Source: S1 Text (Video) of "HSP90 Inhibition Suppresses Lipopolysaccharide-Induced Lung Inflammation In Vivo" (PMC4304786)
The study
The authors test how ganetespib, a drug that blocks the chaperone HSP90, affects lung inflammation caused by bacterial lipopolysaccharide in mice. Separately, they use live imaging of cultured neutrophils to ask whether the drug acts directly on the survival of these cells.

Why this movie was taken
It is the vehicle (DMSO, no drug) control of the culture assay. Neutrophils purified from mouse bone marrow were plated in 384-well plates with G-CSF (10 ng/mL), used as a survival factor. Companion movies show ganetespib or SN-38, a positive control for cell killing. Green is Cell Tracker Green, loaded into the cells beforehand; red is propidium iodide in the medium, which stains cells that have lost membrane integrity. The frames also appear to include a greyscale transmitted-light image. Single panel, wide-field microscope, 10x objective, 37°C, one image every hour for about 24 h; the printed clock starts at 1 h and the last label appears to read 25 h. Scale bar 100 µm.

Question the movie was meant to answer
How do the number, appearance and viability of neutrophils change, if at all, over about a day in vehicle with G-CSF?

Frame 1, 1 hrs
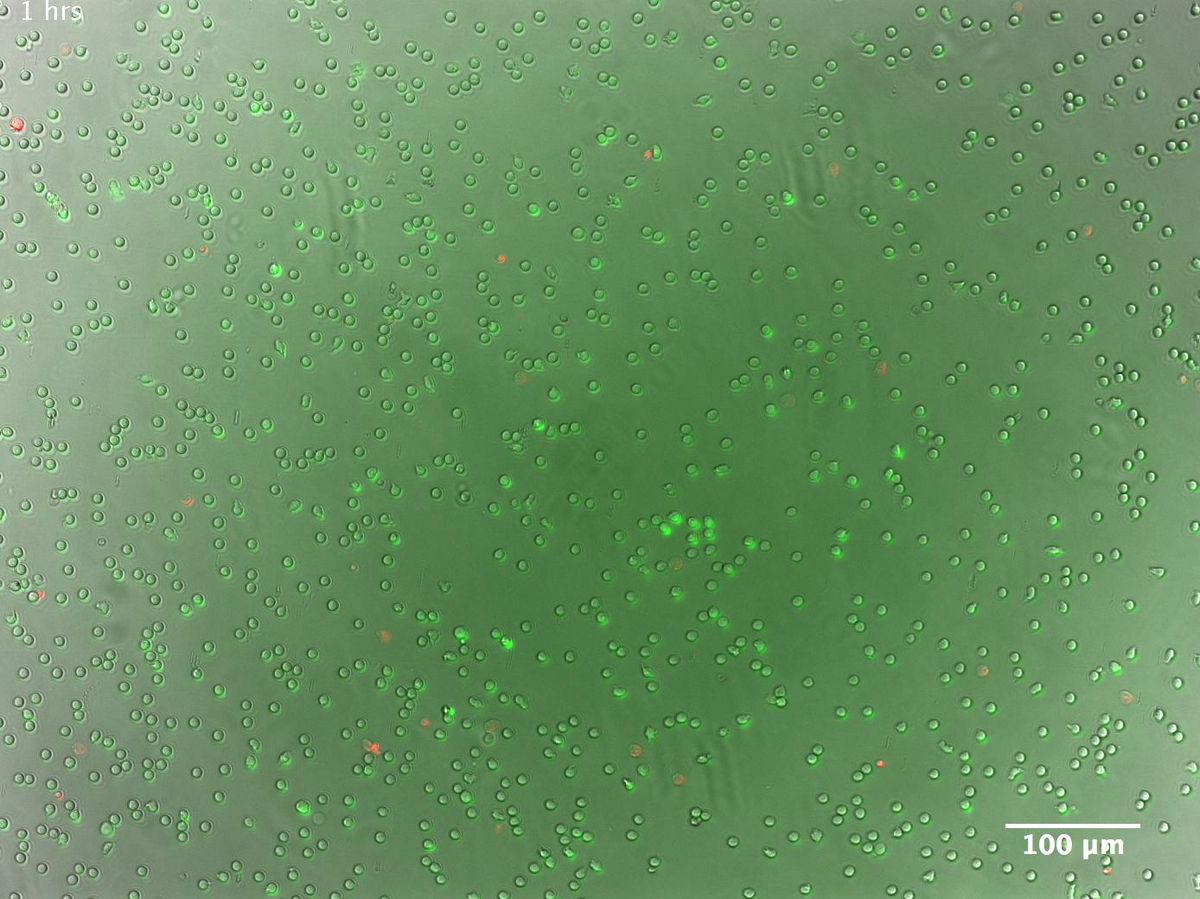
The culture holds neutrophils from mouse bone marrow, short-lived cells that no longer divide and that die by apoptosis on an internal timetable unless survival signals delay it. Here G-CSF supplies that signal. In other work, its receptor acts through JAK-STAT and PI3K-Akt pathways, helping to sustain anti-apoptotic proteins such as Mcl-1. Several kinases in these pathways depend on HSP90, so an inhibitor could plausibly shorten neutrophil life. This vehicle well shows how the cells fare without drug.

Living cells retain Cell Tracker Green in their cytoplasm, while propidium iodide reaches the nucleic acids only of cells whose membrane has failed. Early apoptotic cells still exclude it, so propidium iodide marks a late step, and shape must help reveal earlier ones.

At 1 h, the population is largely intact: hundreds of mostly separate, round, smooth-edged cells about 9 µm across exclude propidium iodide. A minority are elongated or irregular, probably polarising or crawling, though a single frame cannot prove movement. Tracker signal varies between cells, perhaps from uneven loading; the broad central glow is background, so brightness cannot rank viability. A few dozen cells at most are propidium iodide-positive, many faint and ghost-like, probably casualties of isolation and plating.

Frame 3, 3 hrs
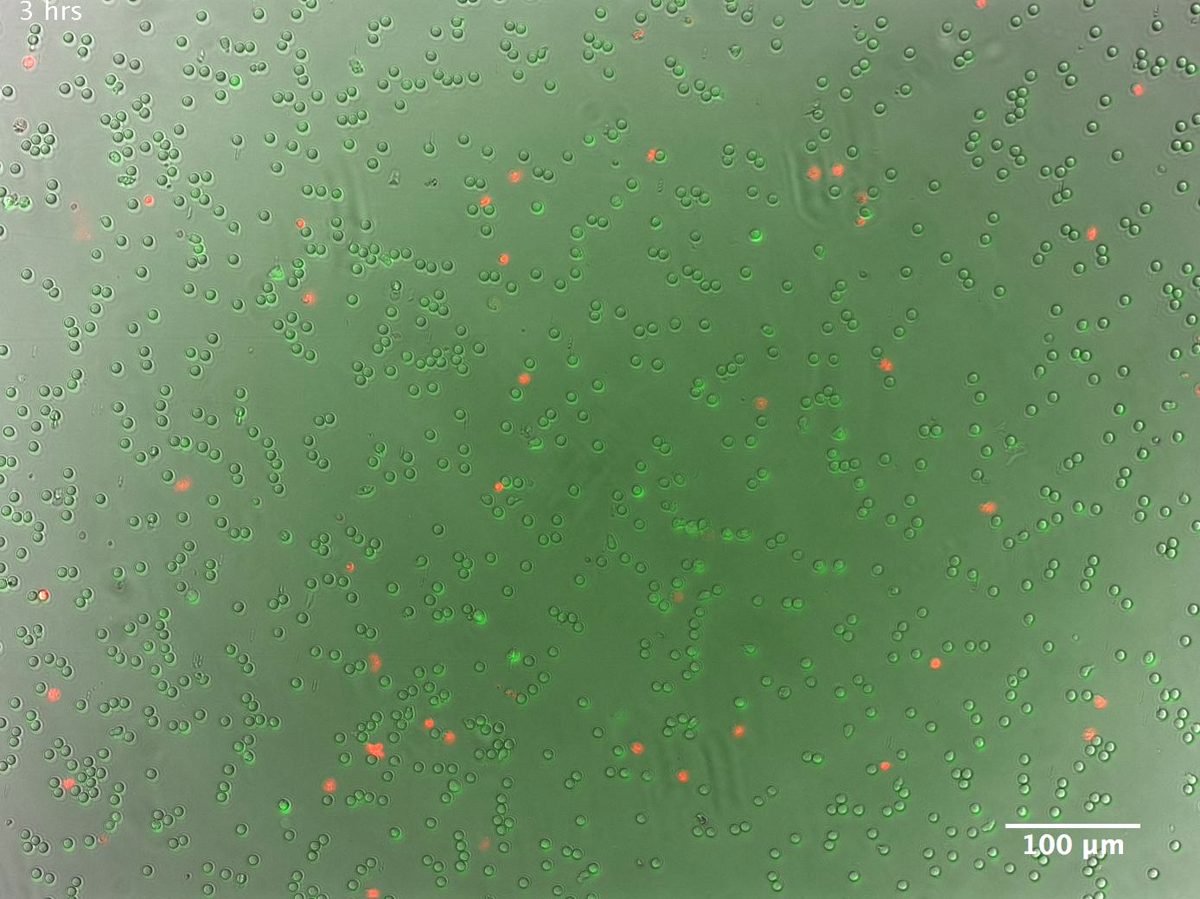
The neutrophil population stays largely intact, and its living cells are probably crawling and regrouping. Intact cells have been rearranged so thoroughly that individuals cannot be followed across hourly frames, yet many propidium iodide-positive cells remain almost where they were. That contrast favours active migration over bulk flow, though looser living cells might also be nudged by medium. More neutrophils now sit in short chains and small clusters, perhaps through adhesion or local attraction. Most are round, with fewer obviously elongated cells than at 1 h.

Two things add to the propidium iodide signal, which rises from about 28 detectable bodies at 1 h to nearly 50. Faint ghosts at 1 h become bright at nearly the same sites by 2 to 3 h, probably as dye keeps entering and binding nucleic acid. But only about two in five of the bodies stained at 3 h lie where stain was already detectable at 1 h, so other cells have newly lost membrane integrity, unless some corpses shifted between frames. This early death probably reflects damage from isolation and plating. Cell Tracker Green looks weaker in many intact cells, but the focus also changes over these hours, so this need not mean dye loss and does not indicate membrane failure.

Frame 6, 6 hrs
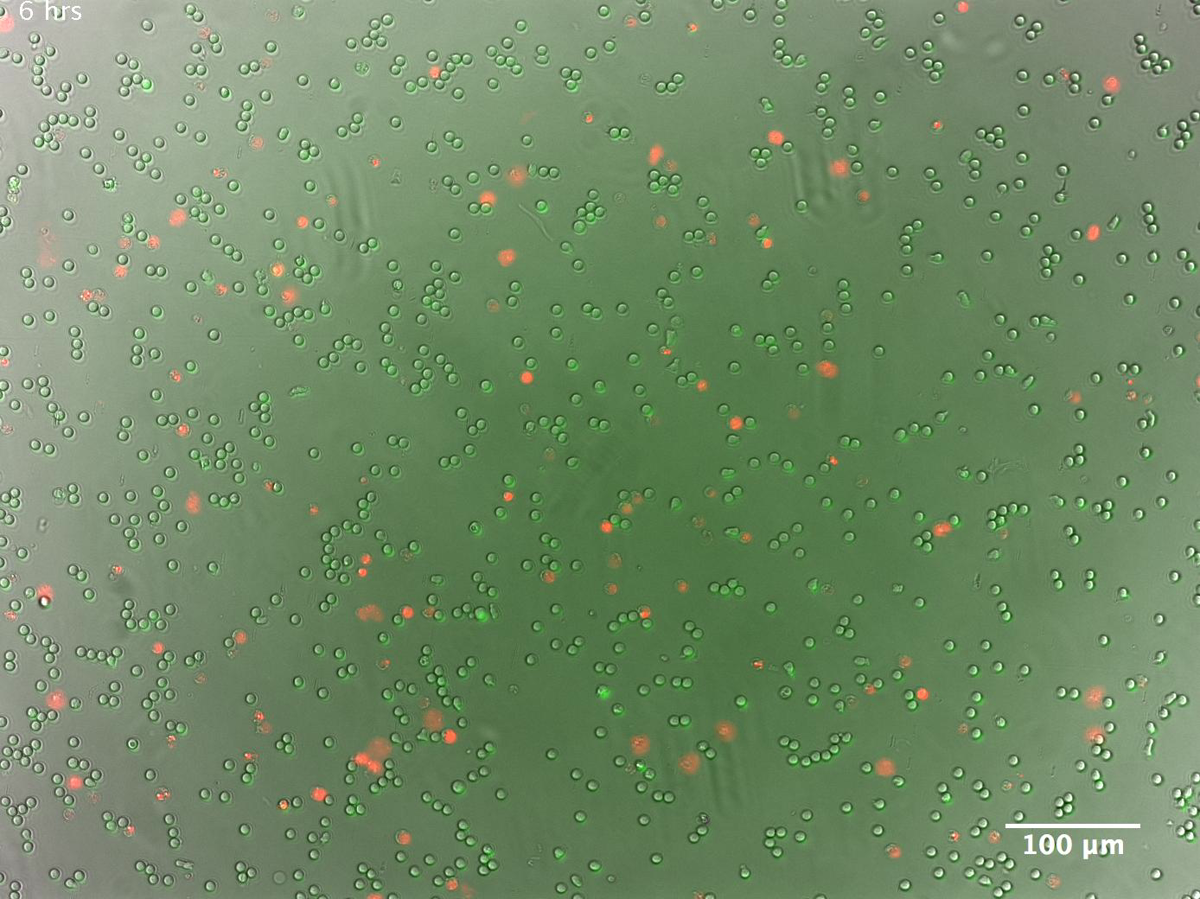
A minority of neutrophils are now dying despite G-CSF. Propidium iodide-positive bodies roughly double between 4 and 6 h, reaching about 120, at scattered sites with no spreading front, while intact cells become slightly fewer. This suggests that cells reach their limits asynchronously, perhaps reflecting differences in age or isolation damage. Many new positives are small and speckled, consistent with apoptotic nuclei that condensed and fragmented before the membrane failed; without phagocytes to clear them, secondary necrosis is likely. At least one speckled body becomes rounder and more uniformly stained within an hour.

Many corpses of the first hours take a different course: they swell. Several that can be followed widen from about 7–8 µm at 3 h to 11–14 µm at 6 h, broader than a living neutrophil, while their peak dims and their total propidium iodide signal grows. Blurring from lifting out of focus would spread light without adding to it, so chromatin is probably loosening, exposing more DNA to dye and spreading it beyond the original cell. That fits necrotic lysis or NET-like release, which the dye cannot tell apart. Not every early corpse does this; some stay compact.

Most neutrophils remain round, smooth and propidium iodide-negative. They keep regrouping into chains and compact clusters, some around corpses, further supporting active movement. Most large corpses hold their places, but roughly a third shift each hour.

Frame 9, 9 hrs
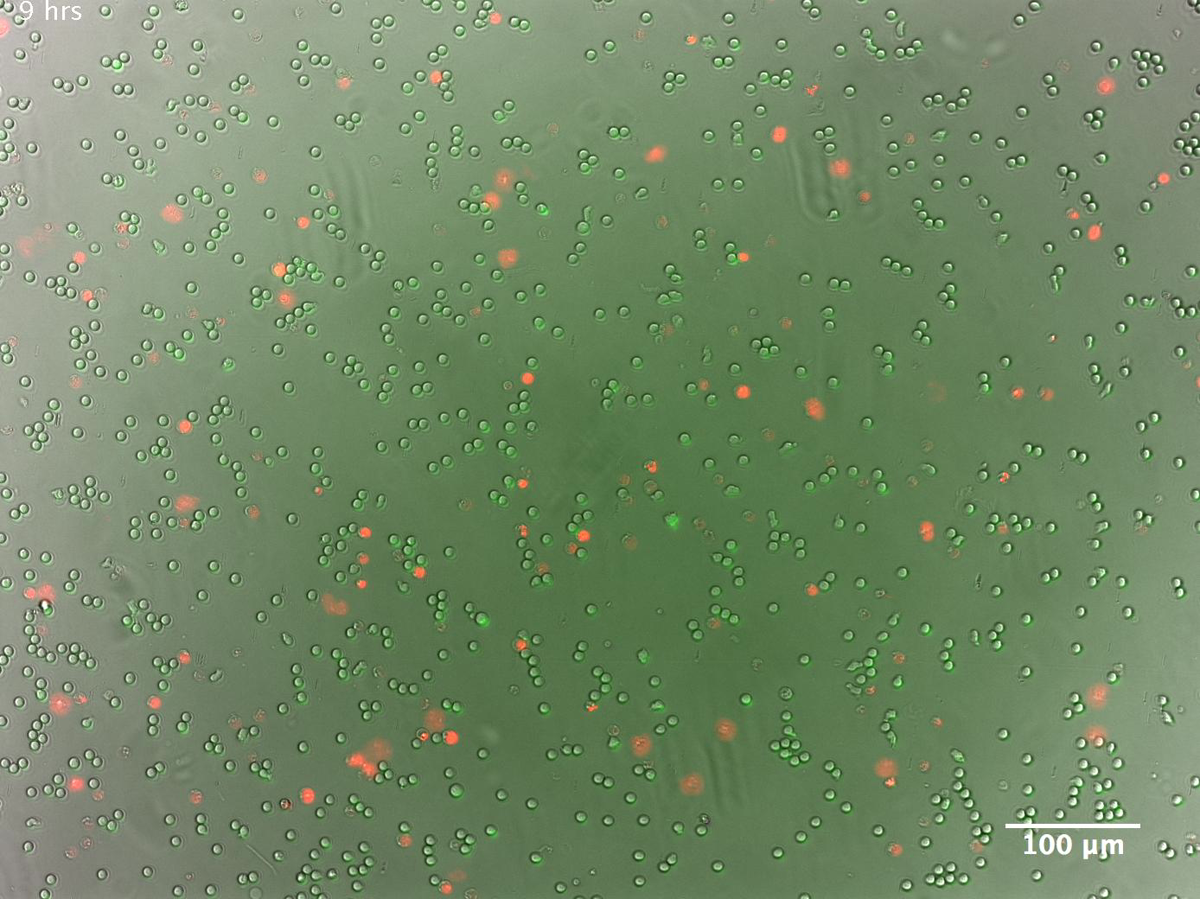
The stained number levels off near 120, but the neutrophils have not stopped dying. Intact cells still fall by roughly 5–10% between 6 and 9 h, although some could have left the field. New small, bright or speckled corpses keep appearing while others fade: one speckled body at 6 h is a dim, ring-like ghost at the same place by 7 h, and another, near an elongated diffuse corpse, apparently stains brightly at 7 h, keeps only a stained fragment at 8 h and is a ghost by 9 h. Such cells have probably lost stainable nucleic acid through nuclease digestion or leakage, though a small focus shift could add to the fading. Because corpses fade, the number stained at any moment understates cumulative death.

Two kinds of corpse now coexist. About 25 large, diffuse ones, up to 15 µm or more across, persist with strong total signal; most lie where stain was already present by 3 to 4 h, so they are mainly the swollen remains of the earliest deaths. The later dead mostly stay small and fade. Most large corpses keep their places, while about a third shift each hour, and some small ones move too.

Intact cells again reassemble into different chains and clusters, so much of the population probably remains motile. Several have irregular outlines without propidium iodide; they could be polarising or blebbing early in apoptosis, which hourly images cannot separate.

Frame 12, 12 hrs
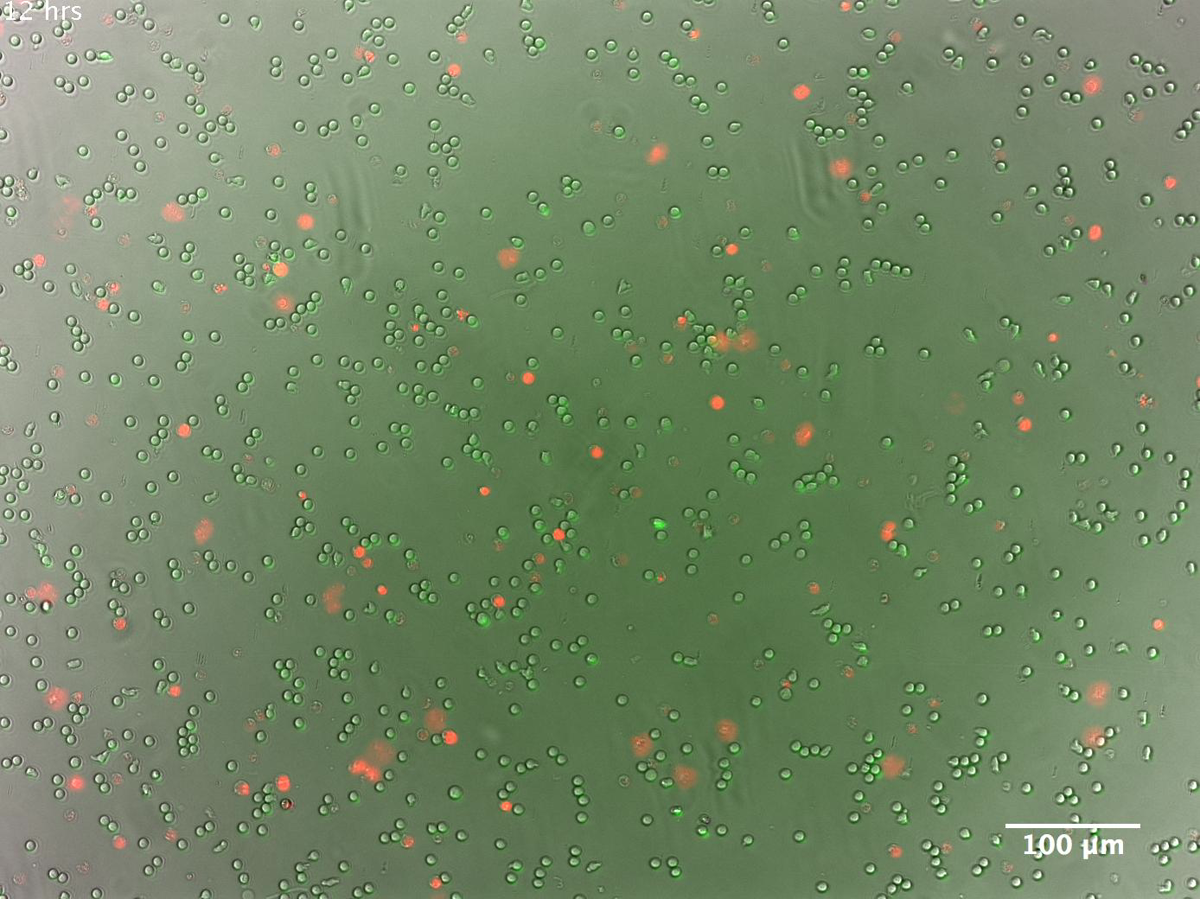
Living neutrophils probably now move their dead neighbours. A pair of large, diffuse corpses held its place until 10 h. By 11 h intact cells clustered tightly around a similar pair about 50 µm away, and by 12 h such a pair, still with attached cells, lay roughly 160 µm further on. The original site is empty and nearby corpses stayed put, so passive flow is unlikely. Crawling cells could be towing a body made sticky by exposed DNA or membrane debris, though hourly sampling leaves its identity unproven. Several other corpses shift only slightly.

Death continues sparsely: propidium iodide-positive numbers hold roughly steady as new corpses appear and others fade. A compact, speckled corpse at 9 h becomes round and uniformly stained by 10 h, as expected if fragmented chromatin swells and disperses during secondary necrosis. Most neutrophils still exclude dye and keep regrouping, so survival in G-CSF persists at half a day.

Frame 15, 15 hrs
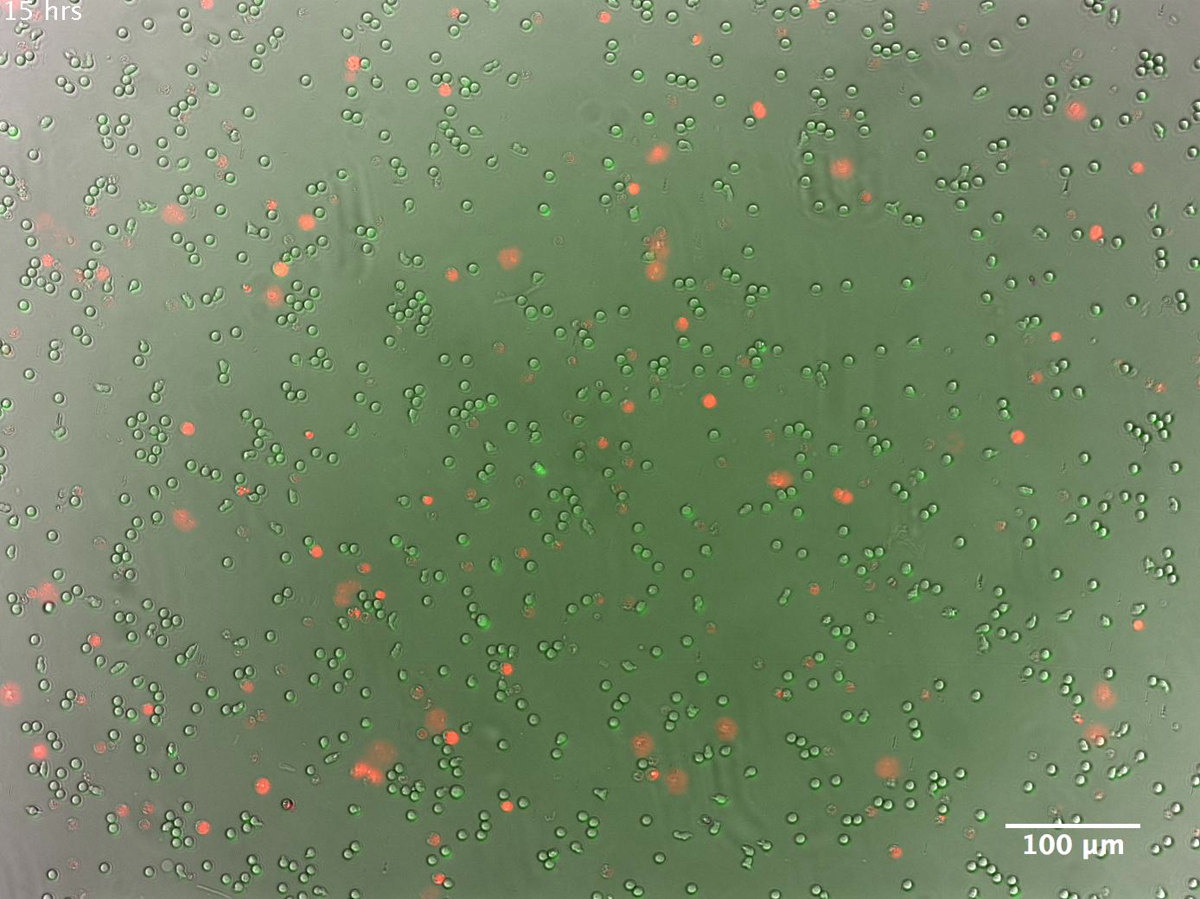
The living neutrophils apparently keep shifting their dead neighbours, in bursts. The paired diffuse corpses that had intact cells attached at 12 h turn up about 100 µm away by 13 h, again judged by matching shape and the emptied site. They then mostly pivot in place through 15 h, without an obvious crowd of cells around them. Stop-start motion fits towing that ends when the cells detach, though contact during the move falls between frames.

Several compact corpses also creep a few tens of micrometres in differing directions, while other large diffuse ones hold position. That argues against bulk flow and suggests adhesion varies from corpse to corpse.

Death remains sparse. New speckled propidium iodide-positive bodies appear among living cells by 15 h, while some older ones dim, leaving the stained number roughly steady. Most neutrophils are still round and dye-excluding, and they keep regrouping. A scattered minority are elongated or irregular, so motility, and probably G-CSF-supported survival, continues.

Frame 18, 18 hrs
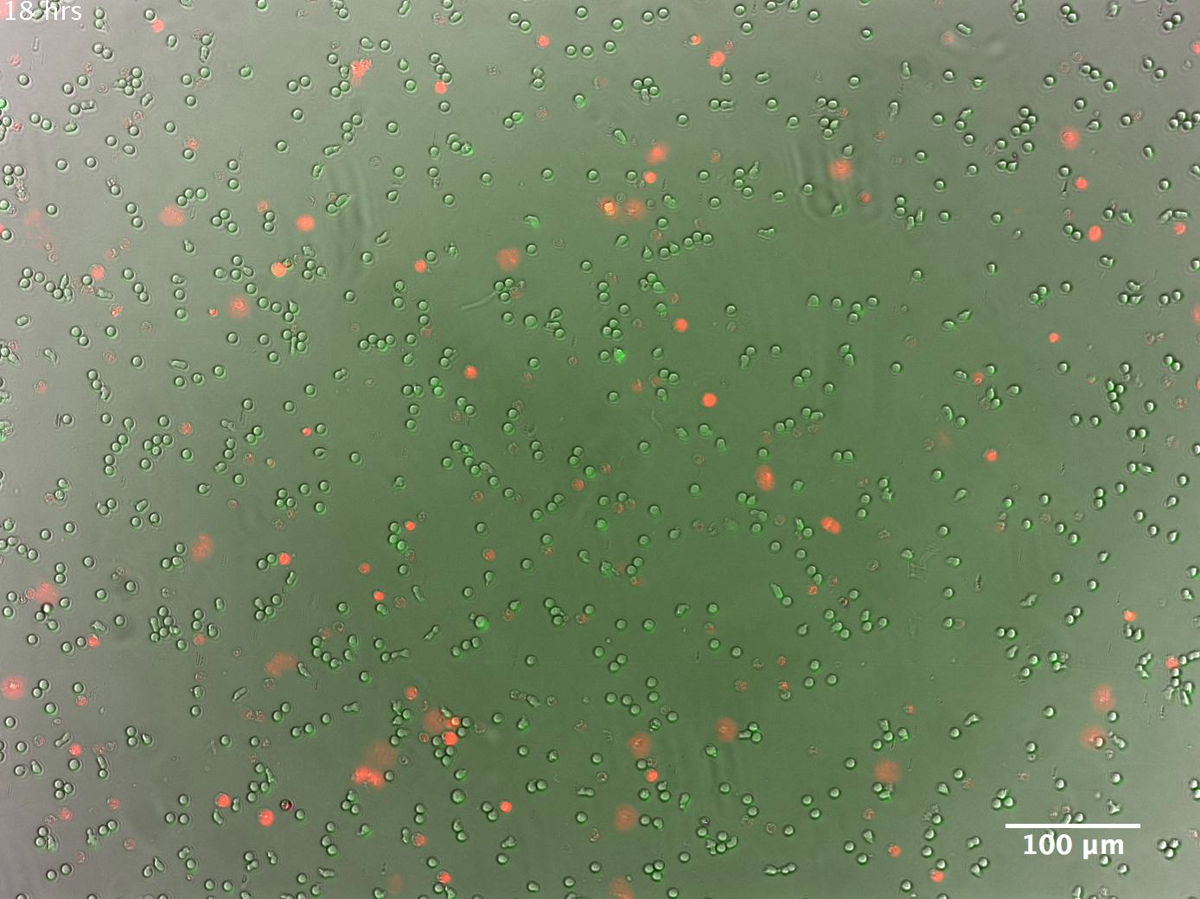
The living neutrophils still appear to be surviving on G-CSF and crawling at 18 h: most exclude propidium iodide and regroup every hour, while a scattered minority are elongated or irregular.

Death is slow and is offset by loss of stain from older corpses. One uniformly bright corpse dims to a speckled ghost at the same place between 15 and 16 h and stays dim, probably as its DNA is digested or leaks away. Elsewhere, a newly speckled body at 16 h becomes more evenly stained by 18 h, again as expected if nuclear fragments disperse after the membrane fails. Dim ghosts are now common, so the roughly steady number of bright bodies hides accumulated death.

Some diffuse corpses keep moving. One creeps about 70 µm over three hours, and a pair pivots, then shifts by 17–18 h, while nearby corpses stay put. Pushing or towing by living cells remains likely, but the steady creep shows that movement is not always in bursts, and sustained contact is not seen.

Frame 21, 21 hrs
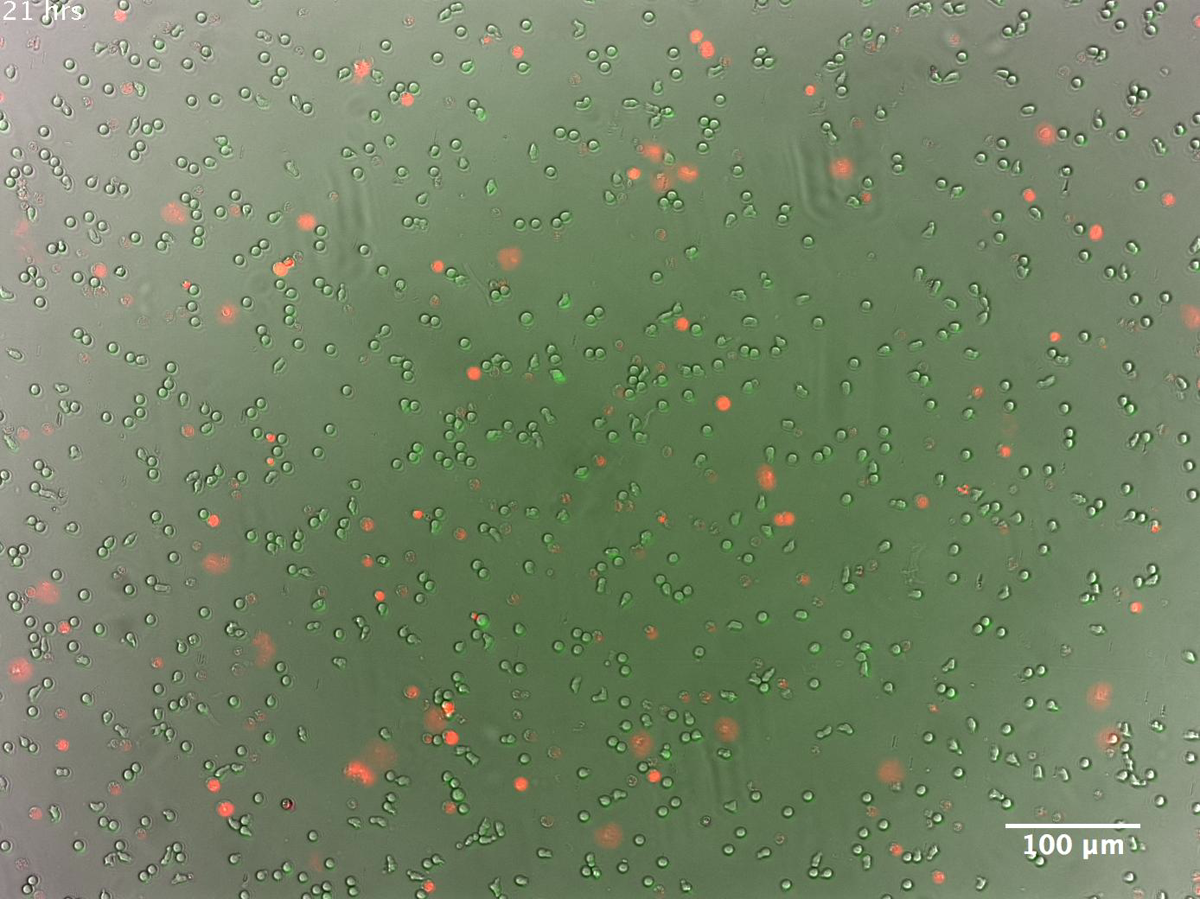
More of the living neutrophils are now probably polarised for crawling. Elongated, tapered or irregular outlines become more common among dye-excluding cells by 20 to 21 h, although most cells remain round. There is no matching surge in propidium iodide-positive bodies, which favours motility over widespread dying, but early apoptotic blebbing can look similar and would take up the dye only later. Survival therefore persists at 21 h, with sparse death still offset by fading corpses.

Dead cells continue to be displaced individually, probably by the crawling cells. One compact bright corpse moves about 60 µm in a fairly steady direction over three hours, while a diffuse corpse nearby shifts only slightly the other way. A diffuse pair pivots until 20 h, then apparently jumps about 60 µm, ending beside two corpses that had barely moved. Both steady creep and bursts thus recur, and their independence again argues against bulk flow, though the cells doing the pushing are not resolved at hourly intervals.

